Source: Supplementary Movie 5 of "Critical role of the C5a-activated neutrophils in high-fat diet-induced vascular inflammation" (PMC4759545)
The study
The authors feed mice a high-fat diet (1.25% cholesterol, 20% fat) or normal chow from 7 weeks of age, and use intravital fluorescence microscopy to watch leukocytes in a large artery of the living, anaesthetised, ventilated animal.

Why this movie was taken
It is one of a diet time series (1, 2, 4 and 8 weeks), each with a normal-chow control. This one is a wild-type male C57BL/6 mouse after 4 weeks of high-fat diet; its chow control is a separate movie. Rhodamine 6G, injected into the right femoral vein, is the fluorescent dye used to make leukocytes visible (bright on dark). The view is the left femoral artery at the level of the epigastric branch, through a 20× water-immersion objective. Single greyscale panel, no printed clock or scale bar. The methods say movies were recorded for 1 min at 5 frames per second, but this file has 61 frames, so the real frame interval is uncertain.

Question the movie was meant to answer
How do leukocytes behave at the inner surface of the femoral artery after 4 weeks of this diet, compared with normal chow?

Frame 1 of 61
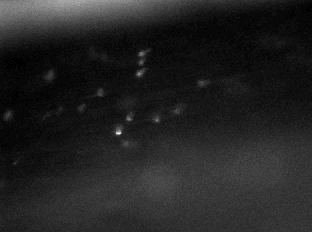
The femoral artery carries fast, pulsatile blood past a single layer of endothelial cells, and high shear normally leaves leukocytes little chance to grip that surface. From other work, cholesterol-rich feeding can activate arterial endothelium. P- and E-selectin then catch leukocyte ligands such as PSGL-1 in short-lived bonds that support rolling, and chemokine-activated integrins binding VCAM-1 and ICAM-1 can turn rolling into arrest. The movie asks whether four weeks of the diet has tipped the wall toward such capture, probably before any plaque, since wild-type C57BL/6 mice resist atherosclerosis.

About a dozen leukocytes, loaded with rhodamine 6G (which accumulates in mitochondria), are scattered along the vessel, including a cluster of three. Most appear as compact spots, whereas cells carried freely in the arterial stream should smear into streaks or vanish, so many are probably slowed at or near the endothelium. Fainter, blurred cells probably lie outside the focal plane, and a few drawn-out signals could be moving cells. The diffuse glow along both sides probably comes from dye in the wall and surrounding tissue. One frame cannot separate rolling from firm adhesion, nor identify leukocyte subtypes; later positions will, and attributing the number to diet needs the chow control.

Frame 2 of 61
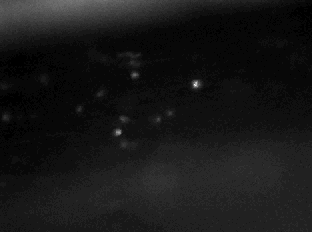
The leukocytes are now split into two behaviours at the arterial wall, which supports the earlier guess that many are slowed by the endothelium. The group of three, the cell farthest upstream, and several others all advance the same way along the vessel, by roughly one cell diameter. Others among them, including the brightest cell of frame 1, hardly move. Because neighbours move differently, motion of the whole artery cannot explain this.

Such short steps are far too slow for free arterial flow at either plausible frame interval, so the advancing cells are probably rolling, with selectin bonds forming at the front as those behind break. The near-stationary cells may be integrin-arrested or only pausing; one interval cannot tell. The upper two of the three now look smeared, perhaps from faster movement or vessel pulsation, whereas the far cell brightens and sharpens, probably by coming into focus rather than by activation.

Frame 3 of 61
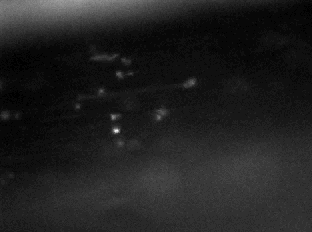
The leukocytes keep their split between rolling and holding, and the rollers now differ clearly in speed. In the trio, the uppermost cell travels farthest downstream and is drawn into a streak, supporting faster motion as the cause of its earlier smear. The lowest advances nearly two cell diameters and the middle one only about one, so the group is breaking up. Such neighbour-to-neighbour variation probably reflects uneven selectin bonding or distance from the wall.

One cell of a nearby pair rolls up against its almost stationary partner, a meeting that need not mean adhesion between them. Several others, including the brightest cell of frame 1, have held for a second interval, which favours integrin-mediated arrest over brief pausing without proving it.

A long, faint streak runs downstream from the far cell, probably a free-flowing leukocyte crossing during the exposure; a membrane tether would trail upstream. The short upstream tail on the trio's lowest cell could be a tether, motion blur or another small cell.

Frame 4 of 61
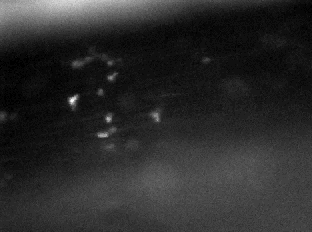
Leukocytes are moving between slow contact and fast transport along this wall. The far upstream cell has vanished, and a very bright cell now sits where the faint streak of frame 3 ended. That streak was therefore probably the far cell itself breaking loose, rather than a separate free-flowing leukocyte as I suggested. It was probably recaptured beside a dimmer resident, whose overlap would add to the brightness. This fits selectin bonds that fail and reform, although another cell could have landed there.

The trio changes its speed order. Its uppermost cell is still fastest and trails a smear, but the middle cell now covers about two diameters while the lowest slows to about one. Each cell's pace therefore varies from moment to moment, as expected if its bond number fluctuates. The brightest cell of frame 1 appears to have slid downstream by one to two diameters, and several other holders also advance. This corrects my reading of arrest: most were pausing or rolling slowly. One cell just upstream of the landing site hardly moves and remains the best candidate for integrin-mediated adhesion; its fixed position also argues against tissue drift. A new cell far upstream was probably freshly captured, or came into focus.

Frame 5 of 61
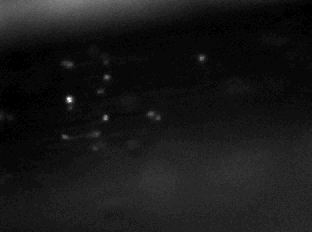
The wall continues to hold most of these leukocytes in slow contact while one breaks into a fast run. Near the lower edge of the group, a leukocyte reaches a point about four to five diameters downstream, and a faint streak joins it to a slower cell behind. Bonds probably failed briefly before slowing it again. A tether between cells is possible, but motion blur is simpler, and which of two neighbours ran is unclear.

The bright, newly landed cell creeps only about half a diameter and separates visibly from its dim neighbour, supporting recapture and overlap. The far-upstream newcomer persists and also creeps. A merged pair now resolves into two as its leader rolls ahead, so contact did not bind them. The arrest candidate still holds.

Several cells that had tails slanting the same way are now compact, so pulsatile wall motion probably contributed to the earlier smears I read as speed. The field-wide dimming is not loss of cells.

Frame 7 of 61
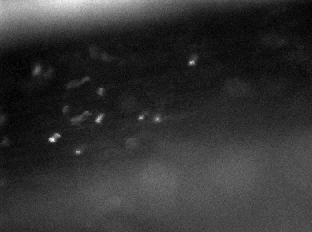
The endothelium keeps releasing and slowing leukocytes, so contact here is still mostly reversible. The bright cell that landed by frame 4 has gone from its site, while a dimmer cell remains there, probably its old neighbour. It most likely detached once its selectin bonds failed without integrins locking, though it may have left focus. Two elongated signals now lie nearby; the one nearer the trio's old path probably comes from cells that were rolling there, while the other follows a faint cell that appeared in between.

The leukocyte that ran earlier is now slow and bright, and has two lobes. Its former trailing neighbour has disappeared from behind, so it may have caught up, but other cells slant the same way and pulsatile blur could double a single cell.

The pair's leader rolls ahead while its partner barely moves, making that partner a second arrest candidate. The original candidate also holds, favouring integrin adhesion in a minority. The far-upstream cell and the lowest cell roll on by one to two diameters.

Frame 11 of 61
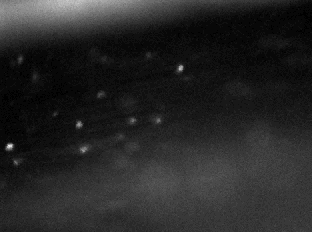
The arterial wall keeps exchanging leukocytes: new cells enter slow contact as others leave it. One newcomer appeared beside the far-upstream cell and overtook it, covering four to five diameters while that cell crept about one to two. Another appeared near a blurred resident and rolled roughly four diameters. Both are probably fresh captures, although entry into focus is possible. Cells sharing nearly the same flow at such different speeds suggest uneven selectin bonding, or different distances from the wall.

Both of frame 7's elongated cells are gone, the lower one abruptly and the upper after rolling compactly and fading, so detachment and loss of focus both remain possible. The two-lobed leukocyte stretched mid-run and is now a single compact cell, so stop-and-go movement within an exposure explains its lobes better than my suggestion that a second cell caught up.

Both arrest candidates still hold as the pair's leader creeps one diameter ahead, strengthening the case for integrin adhesion in a minority.

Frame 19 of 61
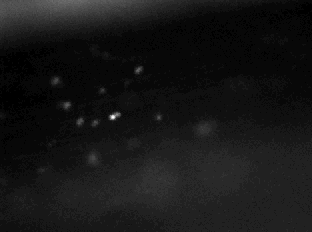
The wall keeps capturing leukocytes as others leave, so slow contact persists despite turnover. A bright leukocyte appears upstream with a faint trail, probably newly captured. It soon shows a second lobe and slows from about two diameters per frame to about one. The lobes persist while neighbours look compact, so these are probably two cells rolling together. In other work, leukocytes capture each other through L-selectin and PSGL-1, but neighbouring paths could also explain the pairing.

Two more bright leukocytes enter contact downstream and then creep, the upper one slowing steadily. The newcomer that had rolled away from the blurred resident dims beside a downstream streak and disappears, probably by detaching, whereas the runner that had become compact rolls on out of view. The far-upstream cell and the former pair's leader each roll on about five diameters.

Both arrest candidates hold their sites, even as the bright doublet passes beside one, further favouring integrin adhesion in a minority. A large blurred cell also creeps downstream, suggesting that rolling extends along the curved wall outside the focal plane.

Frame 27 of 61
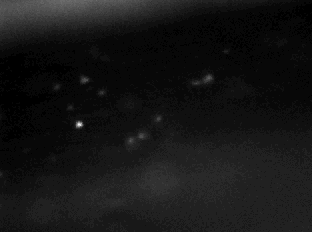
The endothelium keeps renewing its rolling leukocytes while two cells remain fixed through the whole interval, which makes integrin-mediated arrest of a minority still more likely. Around them, the bright leukocyte creeps about four to five diameters downstream, whereas the one above it covers about seven in uneven steps and passes the upper fixed cell without stopping. Such stop-and-go rolling fits small numbers of selectin bonds breaking and reforming.

I read the bright doublet as two cells, but it now looks like one compact cell. Its neighbour also doubled briefly, so wall motion or a step during exposure explains the lobes better, though overlap remains possible.

The farthest downstream leukocytes leave: one accelerates before disappearing, while others fade, through detachment or loss of focus. The large blurred signal resolves into two leukocytes, which sharpen as they roll, probably along the curved wall into focus; the follower closes on its leader. Further leukocytes appear upstream, so capture appears to continue.

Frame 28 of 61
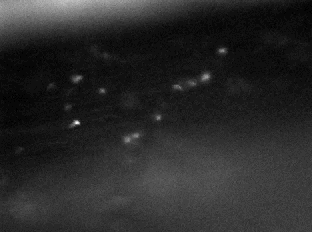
The leukocytes continue stop-and-go rolling over this single interval, while both arrest candidates hold their places within a small shift of the whole field. The bright leukocyte barely moves its main body but gains a dim lobe on its downstream side, as if it sat still for most of the exposure and then stepped forward as bonds let go. The leukocyte above it advances about one diameter and also elongates, whereas both fixed cells stay compact. That contrast favours a step during exposure over the wall motion I offered for such lobes, though overlapping cells remain possible.

The two leukocytes rolling in from focus each creep forward, the follower still gaining slightly. Farther upstream, two signals become a row of three: probably two overlapping cells separated as one ran ahead, or a new cell was captured. The uppermost upstream leukocyte advances about half a diameter and sharpens; since the whole field brightens, its brightness does not indicate activation.

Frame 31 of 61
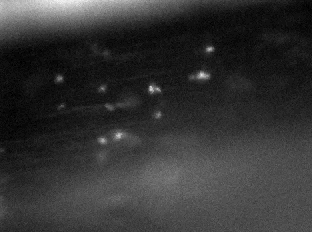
The endothelium loses its bright roller while other leukocytes crowd, separate and keep creeping, so contact remains mostly reversible. That cell disappears immediately after showing its downstream lobe, which suits a step that became full detachment as its selectin bonds failed. Loss of focus is less likely, because nearby cells stay sharp.

The follower catches its leader and the two overlap as one signal, then separate when one runs about two diameters ahead; which one ran is unclear. They therefore show no lasting adhesion to each other. Upstream, the two leading cells of the row also close into a tight doublet, while the third elongates and barely advances, perhaps pausing.

A faint streak now runs both ways from a compact spot that was absent one frame earlier. This is probably a fast leukocyte touching the wall briefly during exposure, though two cells could overlap. Both arrest candidates keep their sites, further favouring integrin adhesion.

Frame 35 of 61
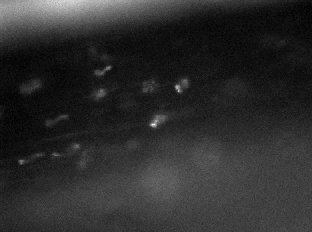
The leukocytes keep rolling, one makes a long run, and at the end of the interval several step farther together while the two arrest candidates hold their sites. In frame 34 the uppermost roller shows at both ends of a faint trail seven to eight diameters long, and by frame 35 only the downstream cell remains. It probably broke loose and was caught again within one exposure, as selectin bonds failed and reformed.

The lower pair strings out along the wall, its leader covering roughly nine diameters. The bright upstream cell creeps, then jumps more than a diameter, and the most downstream roller also makes its longest step. A shared surge suggests higher wall shear, perhaps from the pulse, with load-bearing integrins holding the fixed cells, although uneven frame timing could contribute. The compact spot in frame 31's streak stays and rolls on in uneven steps, the last the longest. It was therefore probably captured, rather than touching the wall briefly as I suggested.

The tight doublet moves downstream and loses its bright form, giving way to a beaded trail. Both fixed cells abruptly broaden and one brightens strongly; other leukocytes may have landed against them, but motion also smears their neighbours.

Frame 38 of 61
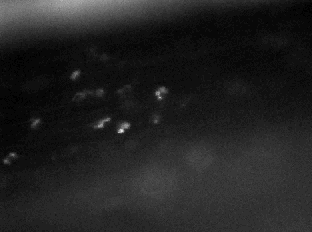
The arterial wall still passes leukocytes downstream by making and breaking bonds, and the surge gives way to slower rolling. The fixed cell beside the brightest signal reappears alone as a dim leukocyte. Two others separate from it: one lies three to four diameters downstream after a single frame, then both roll on at about one diameter per frame. A dim cell also parts from the other fixed cell. The broad signals were therefore probably overlaps with rollers rather than lasting attachment, and both arrest candidates kept their grip as others moved on, as expected of integrin-held cells.

The cell captured in frame 31's streak makes its longest step first, then short ones, while the recaptured upper roller and the bright upstream roller advance fairly evenly. A brief rise in shear remains plausible. However, most cells become compact and then slant alike again, so pulsatile wall motion probably shapes some of these elongated forms.

The large blurred downstream leukocyte fades almost completely, and the roller between the bright upstream cell and the upper fixed cell dims as it advances, through detachment or loss of focus.

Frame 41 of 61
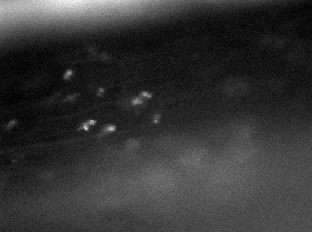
The leukocytes keep rolling slowly, and both arrest candidates hold their sites as neighbours pass downstream, again fitting integrin adhesion in a minority. The bright pair that left the lower fixed cell advances about one and a half diameters with its spacing nearly preserved, both members taking short steps and then a longer one together. Shared shear or uneven frame timing could explain that without adhesion between them. The uppermost roller covers less than one diameter, so flow alone does not set the pace; bond strength probably matters too.

The bright upstream leukocyte creeps as one rounded signal, then abruptly shows two similarly bright lobes along the flow. Most cells also elongate then, including the fixed ones, so wall pulsation contributes. This cell's wider gap suggests a step during exposure or two overlapping leukocytes parting.

The roller farthest downstream leaves view, while the dim roller approaching the upper fixed cell is no longer distinct, through detachment, defocus or overlap. A blurred signal beside the pair's path stays put, as it has since frame 1; it could be a stationary leukocyte outside the focal plane or a feature of the wall.

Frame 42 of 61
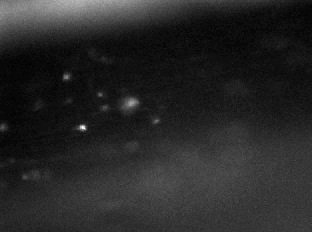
The wall loses or sheds one leukocyte abruptly while the rest creep, so contact remains mostly reversible. The follower of the lower bright pair vanishes from its site in one frame as its leader advances only about half a diameter. It probably detached when its selectin bonds failed, although it could have run ahead and overlapped the leader. A beaded cluster sharpens farther downstream near the lower wall, but nothing links it to the missing cell.

Both arrest candidates move only with the small shift of the whole field, and so does the blurred stationary cell, consistent with integrin adhesion. The fixed cells and the leader are compact again, supporting wall pulsation as a cause of their elongation. The bright upstream leukocyte's lobes collapse into one broad, soft signal, which weakens the idea that two cells were parting; overlap with a defocused neighbour is possible. A dim cell appears beside the upper fixed cell, probably newly captured or emerging into focus.

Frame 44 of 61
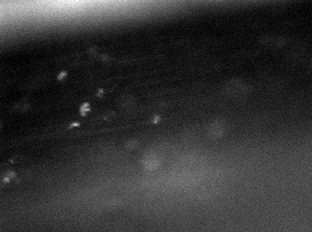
The bright upstream leukocyte breaks from its slow creep into a short run, then slows again, as expected if a few selectin bonds fail and new ones soon catch it. It advances four to five diameters in one frame with a tail pointing upstream, then little more than one half. A diffuse patch that has been at its old site since frame 1 stays behind, so overlap with that patch probably explains the earlier broad signal. The runner may instead be the dim cell beside the upper fixed cell, brightened by focus, because that cell is no longer clear at its site. Its lobes in the last frame need not mean several cells: fixed cells slant too, so pulsation contributes.

The remaining leader and uppermost roller only creep, while the beaded cluster moves about two diameters downstream. Both arrest candidates and the blurred stationary signal hold, again favouring firm adhesion of the two sharp cells. Two more blurred signals emerge near the lower wall, probably leukocytes outside focus; one appears to be moving downstream.

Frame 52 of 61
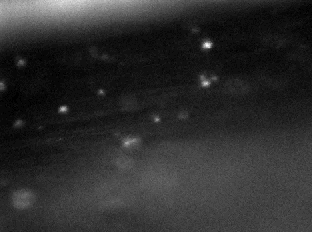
The endothelium keeps recruiting leukocytes, and fresh contacts upstream now replace those lost downstream. One bright leukocyte enters with a dim upstream companion or trail, then rolls about four diameters and becomes compact; a small cluster also forms below it. These are probably new captures, although entry into focus is possible. The earlier leader vanishes in one frame and the beaded cluster rolls out downstream.

I suggested that the runner's lobes need not mean several cells, but they now separate: one leukocyte creeps about two diameters while its apparent partner runs roughly five or six ahead. Such divergence in similar flow fits selectin bonds failing unevenly, and argues against lasting adhesion between the two.

Blurred leukocytes roll downstream near the lower wall, and a brighter cluster appears where one blurred cell had stayed put. Passing cells probably overlap it or pause there; accumulation is unproven. Both arrest candidates hold throughout, again favouring integrin adhesion.

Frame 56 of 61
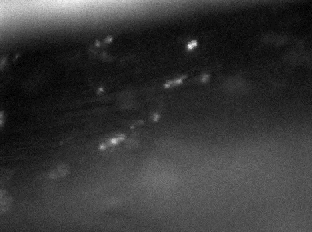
The leukocytes move past firmly held cells without being caught by them, so adhesion appears to be set by each cell's own bonds with the wall. A dim roller reaches the lower arrest candidate, overlaps it briefly and emerges downstream as a faint beaded streak. Both candidates keep their sites, again favouring integrin adhesion.

The cluster near the lower wall also slides off and elongates, leaving a blurred patch behind. This supports passing overlap rather than accumulation with a stationary, out-of-focus cell.

Upstream, the small cluster divides: its brighter part covers three to four diameters, with the last step the longest, while a dim companion barely creeps, fitting uneven selectin bonding. The bright cell nearer the upper wall advances between one and two diameters.

A separate dim cell slightly downstream of that bright one, and closer to the wall edge, disappears just as a leukocyte appears far downstream on a similar path, perhaps released and recaptured, although a fresh capture is equally possible. A bright downstream roller leaves its site in one frame, probably by detaching or running to the field's edge.

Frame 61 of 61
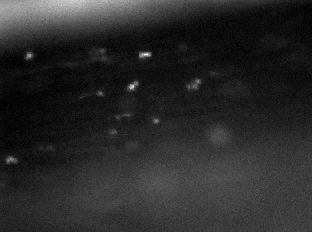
Leukocytes still roll, run and slow along this wall to the end. The brighter part of the divided cluster decelerates from about two diameters per frame to a fraction of one, suggesting strengthening bonds, though arrest is not shown. Its dim companion creeps, while the bright cell nearer the upper wall covers five to six diameters. Near the upper wall, a leukocyte crept, ran about four diameters in one step, then slowed into a compact spot, as expected when selectin bonds fail and reform.

The lower downstream cluster separates, then streaks and leaves a compact cell farther along. The faint beaded streak beyond the lower candidate was a cell that becomes compact and creeps. A line about fifteen diameters long crosses in frame 58 only, probably a free-flowing leukocyte, showing how slow the rollers are. A large blurred leukocyte emerges upstream, still outside focus.

Both candidates hold through the final frame. Overall, this artery shows abundant reversible rolling with minority firm adhesion, probably integrin-mediated; attributing that to diet needs the chow control.

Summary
In this femoral artery, leukocytes slow at the endothelium, roll downstream and mostly leave again. The roughly dozen leukocytes visible at frame 1 are largely replaced by frame 28 and again by frame 61, so contact persists while individual cells turn over. Rolling is uneven: neighbours separate in frames 2–5, one cell runs seven to eight diameters within frame 34, several step together near frame 35, another runs by frame 43 and slows at 44, and another does so before frame 61. Selectin bonds that break and reform would probably produce this.

Two leukocytes hold their sites from frame 1 to frame 61 as others pass, probably through activated integrins binding endothelial ICAM-1 or VCAM-1. No molecule was imaged. A line about fifteen diameters long at frame 58 is probably a free-flowing cell, showing how strongly rollers are slowed.

The 61 frames span about 12 s at 5 frames per second, or about 1 min if evenly sampled over the stated recording. Rolling speeds and adhesion times are therefore uncertain.

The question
After four weeks of high-fat diet, leukocytes at this wall show abundant, reversible rolling and sparse firm adhesion. Frames 2–11 and 19–31 show rolling and turnover; frames 1, 7, 28, 42 and 61 show the same two cells held in place. Earlier work in this preparation counts a leukocyte as adherent if it stays still for at least 3 s (PMC3591208, PMC3098847), which both held cells meet on either time scale.

The paired chow movie looks very different: the same detection finds a median of about ten or eleven compact leukocytes per frame here and none under chow. The diet movie therefore shows far more wall contact than its control. This is one mouse per condition, and focus and brightness differ. Shared surgery makes a purely surgical cause less likely, though variation between animals remains. This movie cannot identify cell type, and nothing here shows transmigration or plaque. In a companion high-fat movie the neutrophil-depleting antibody nearly empties the wall, while its control antibody does not, so many of these cells are probably neutrophils.

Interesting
Firm adhesion is selective: rollers overlap or pass the two held cells without lasting capture (frames 28–38 and 56). Integrin activation may vary between leukocytes, or endothelial ligand may be patchy. In the femoral artery of ApoE-deficient mice, antibody to VCAM-1 sharply reduced recruitment (PMC3591208), and after fat transplantation antibody to CD11b reduced adhesion (PMC3098847). I am fairly sure of the difference, not its cause. The same antibodies with Ly6G labelling in this diet model could separate these explanations.

Rolling is stop-and-go, sometimes with shared steps (frames 35 and 41). The pulse may load bonds in bursts while local bonding sets each cell's speed. I am confident of uneven motion but unsure of pulse control, because frame timing and wall motion could contribute. ECG-synchronised, faster imaging with selectin blockade would test this.

Several blurred patches keep their positions from frame 1 to frame 61, some as rollers pass over them. They could be leukocytes adhering at another depth, cells in or around the wall, or dye in tissue. Faint fixed patches also appear in the chow movie, which favours wall or tissue. My confidence in a leukocyte identity is low. Optical sections with CD45 and endothelial labels would locate them.

